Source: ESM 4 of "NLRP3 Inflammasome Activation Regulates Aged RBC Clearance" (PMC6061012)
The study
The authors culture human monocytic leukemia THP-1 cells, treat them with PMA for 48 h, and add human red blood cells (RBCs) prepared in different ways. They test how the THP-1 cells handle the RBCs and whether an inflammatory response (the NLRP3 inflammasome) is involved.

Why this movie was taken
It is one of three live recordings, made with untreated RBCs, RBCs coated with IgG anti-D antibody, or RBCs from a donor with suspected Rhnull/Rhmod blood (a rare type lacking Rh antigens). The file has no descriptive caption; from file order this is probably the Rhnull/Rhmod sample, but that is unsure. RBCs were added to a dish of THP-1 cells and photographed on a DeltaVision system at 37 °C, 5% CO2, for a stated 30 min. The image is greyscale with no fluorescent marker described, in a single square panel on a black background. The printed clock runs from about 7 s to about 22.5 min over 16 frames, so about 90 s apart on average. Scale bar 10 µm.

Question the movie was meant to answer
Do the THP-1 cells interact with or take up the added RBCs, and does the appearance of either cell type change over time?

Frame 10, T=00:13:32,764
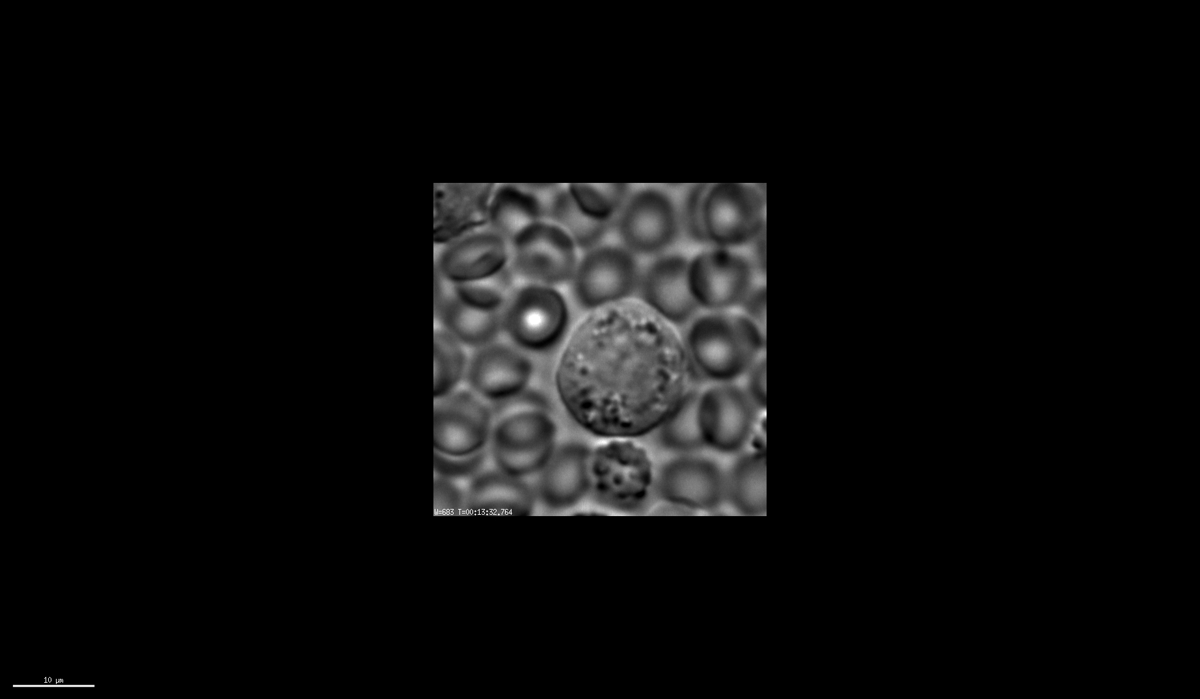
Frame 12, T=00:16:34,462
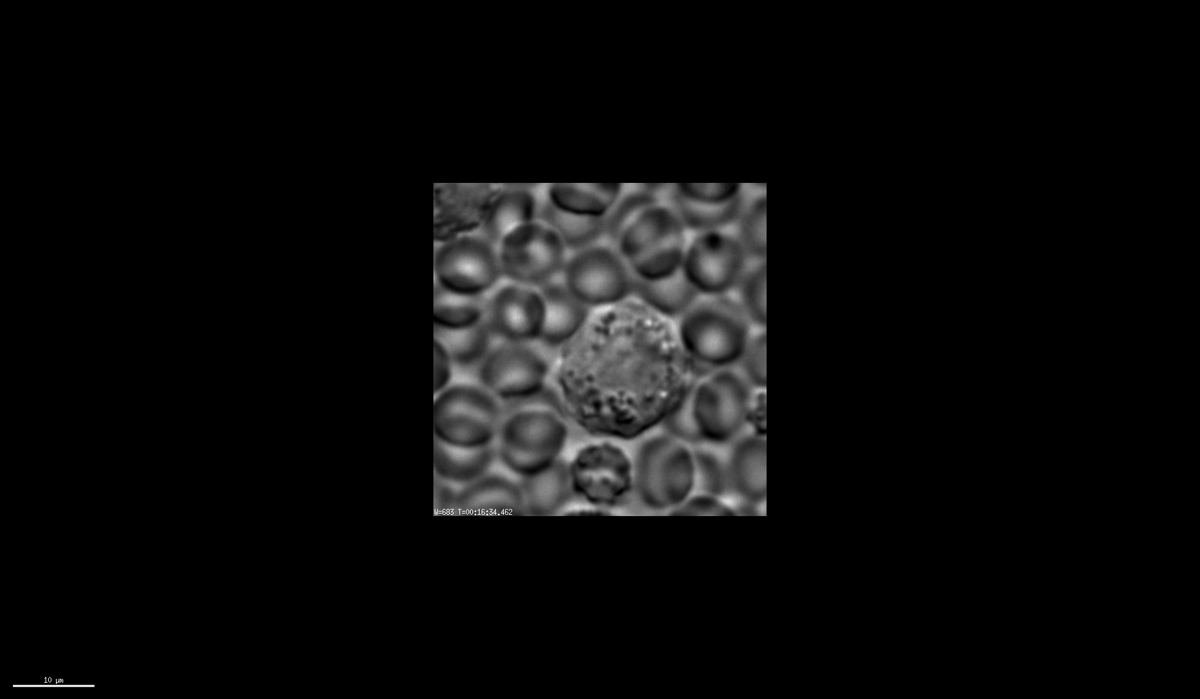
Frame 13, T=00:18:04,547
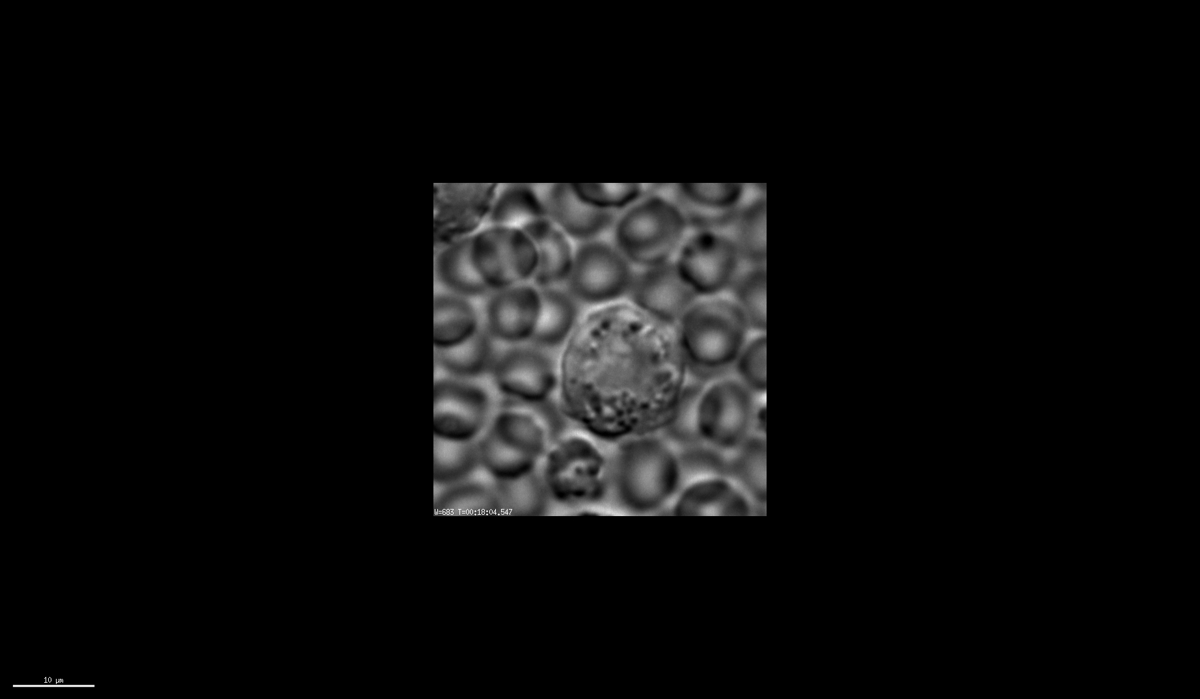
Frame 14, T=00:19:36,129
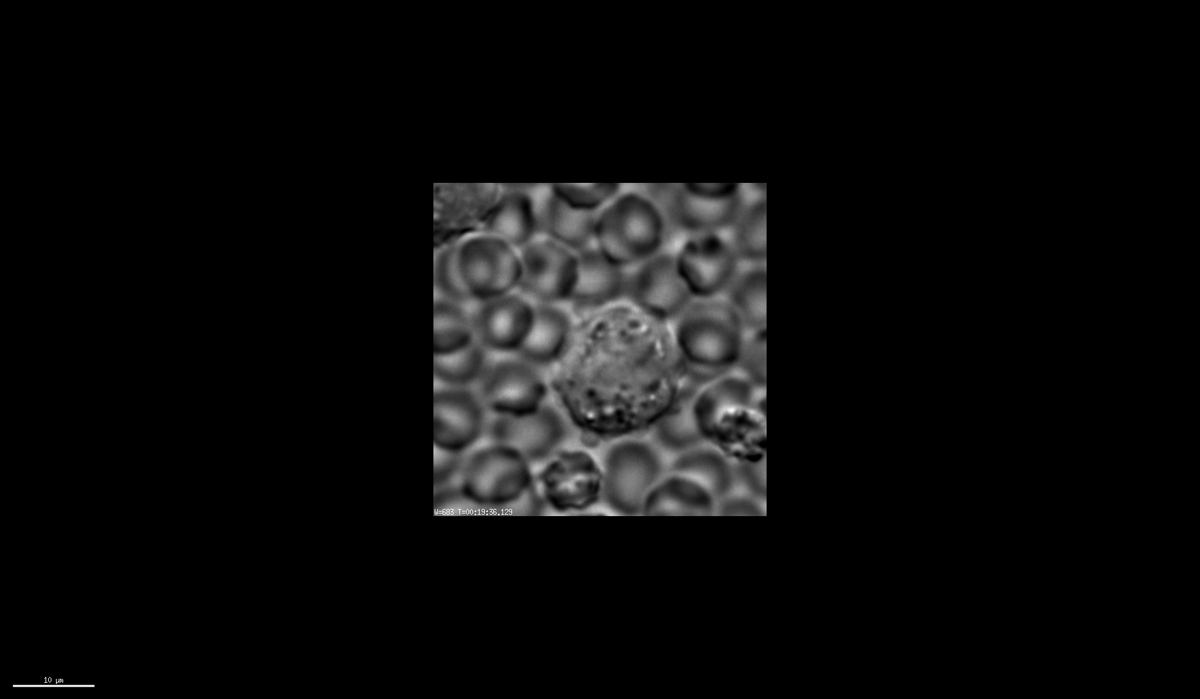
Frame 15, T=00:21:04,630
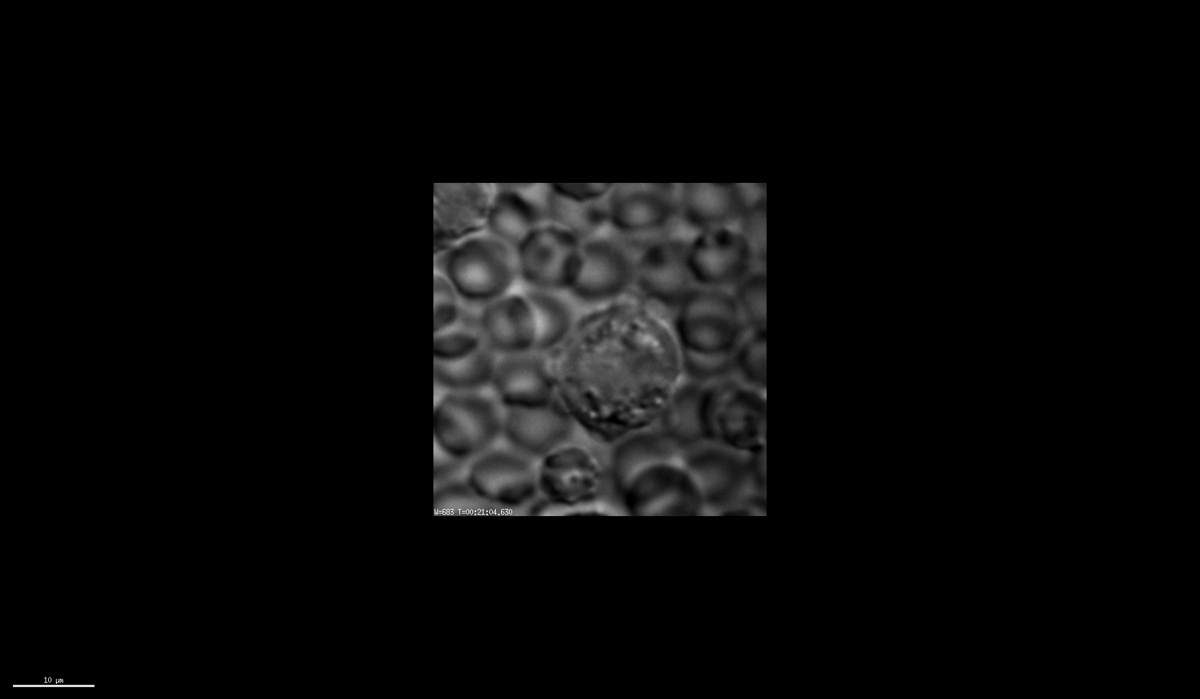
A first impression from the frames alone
One RBC crenates step by step: one knob, then a second, then a scalloped rim. Frames: a sharply focused disc carries a single compact dark rim spot from frame 10. A second, fainter spot joins it at frame 13 and is equally dark by frame 14. By frame 16 it has two strong knobs and an irregular rim, while RBCs around it remain smooth. A possible earlier spot in an RBC in this area at frame 8 cannot be linked to it securely. Established: echinocytosis is often treated as a graded, whole-cell change driven by bilayer and cytoskeleton balance. Inference: knobs starting at one rim site suggest a local weak point, such as a membrane skeleton defect or a local contact, with the rest of the rim following over about 9 min. If the sample really is Rhnull/Rhmod, a weakened Rh complex link to the skeleton is a possible cause, but the sample identity is unsure.

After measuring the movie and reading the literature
One red cell grows knobs one by one
One settled red blood cell shows a single dark knob on its edge for at least 3 minutes before a second is seen beside it, which looks like the ordinary early stage of the spiky-cell change that the authors report for most of these cells.

Red blood cells can turn from smooth discs into spiky cells called echinocytes. The first reader noticed one disc that seemed to do so in steps. What cannot be tested comes first: there is no z-stack, no membrane label and no matched control, so neither a weak point in the membrane nor a role of the Rh defect can be judged.

What is seen is one cell. From 13.5 to 22.5 min a disc at the upper right carries a dark spot at one rim site (270-282°) in all seven frames. A second spot, invisible at 16.6 min, is there at 18.1 min, about 50-60° away, and darkens to frame 15. The first was alone for at least 3 min. The rim where the second appears was as sharp before as when it appeared (0.074-0.090 against 0.076), which argues against a knob merely coming into focus. However, the left and bottom rims blur at frames 15-16, so tilt is not excluded.

Several details of the first account fail. The second spot never gets as dark as the first (0.33 against 0.06 at frame 14). Scalloping is suggested by eye, but my outline measure could not tell echinocytes from smooth cells. And the neighbours do not stay smooth. Of five changing cells picked by eye, only this one shows one knob then two; the lower-left neighbour gains a single spot (0.84 to 0.07), another has a lone bead, and two show several bumps together. One-by-one growth is therefore not a rule here. The first knob is also larger than spots on the full echinocyte, so a stuck particle remains possible.

The best reading is an early echinocyte in a population changing out of step. The source paper reports that change: most, or almost all, Rhnull/Rhmod cells became echinocytes in 30 min. It does not describe single-cell steps. By eye, the other two movies show smooth red cells; an automatic test there was not clean.

A rim start is expected. Echinocyte I is a disc with undulations at its rim, and the nearest paper I opened, PMC10288613, states that first spicules favour the contour and later move inward. What is left as new is one cell with a knob alone for minutes. The donor was single and not sequenced, and storage, medium and crowding were not controlled.

This is a neat view of a change already reported, of low novelty. Fast z-stacks of many cells, with and without THP-1 cells and beside normal red cells, would settle order and cause.

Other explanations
1. Overlap with rims of cells above or below: about 3%. Against: the cell above shifts between f10 and f12 while A stays on the disc and gets rounder (eccentricity 0.51 to 0.34).
2. Tilt or focus reveals existing knobs one after another: about 25% for the order of appearance (not exclusive of echinocytosis). For: one plane, 90 s gaps, loss of edge sharpness at left and bottom at f15-16. Against: B's sector was sharp in f10-12, panel sharpness is flat at 2.78-2.90 in f10-14, A keeps its angle and darkness.
3. Stuck particle, platelet, vesicle or inclusion: about 10%. For: A is large, round and single. Against: B forms beside it and a neighbour gains a similar spot, in a field with echinocytes.
4. Different red cells in the same place: about 2% for f10-16 (steady position and angle); f8-9 excluded.
5. Cause: Rhnull/Rhmod defect, or sample storage, handling, serum-free medium, glass contact or crowding. Untested: one donor, not genotyped; red cells are much less crowded in the other movies.
6. Local contact with the THP-1 cell: unlikely; knob A faces away and is several µm from its edge. Contact with neighbouring red cells is not excluded.

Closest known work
Nearest opened: PMC10288613, live holotomography of spicules forming, merging and splitting on single normal red cells under ibuprofen; says theory and data support first spicules on the contour, then movement inward, citing Lazaro 2013 and Melzak 2020 (neither found in PMC nor opened). Same: graded single-cell spicule formation starting at the rim. Differs: drug-induced, normal donor, spicules by 44 s; no lone knob lasting minutes in the passages I read. Left as new: only one cell, probably Rhnull/Rhmod, in which one rim knob is seen alone for at least 3 min.
PMC6061012 (source, opened): same movies; reports the population change, not single-cell steps.
PMC6474605 (passages opened): defines echinocyte I as a disc with several rim undulations; a model, not a time course.
PMC10813235 (passages opened): lipid domains and Piezo1 in rim and dimple; not spicule order.
PMC6305262 and PMC5911802: listings only, not opened.

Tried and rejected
Laplacian spot detector: unusable, many overlapping rims. Stricter dark-blob detector: finds A in all of f10-16, but also overlaps in the main movie, 0-2 hits per frame in ESM 2 and 5-9 per frame in ESM 3, many at THP-1 granules or debris; not a clean control count. Outline roughness did not separate echinocytes from smooth cells. Link to the frame-8 spot rejected. Full census of red cells not possible: lower layer out of focus and overlapping. PMC searches for spicule order, site memory, glass effect and Rhnull crenation gave nothing closer.

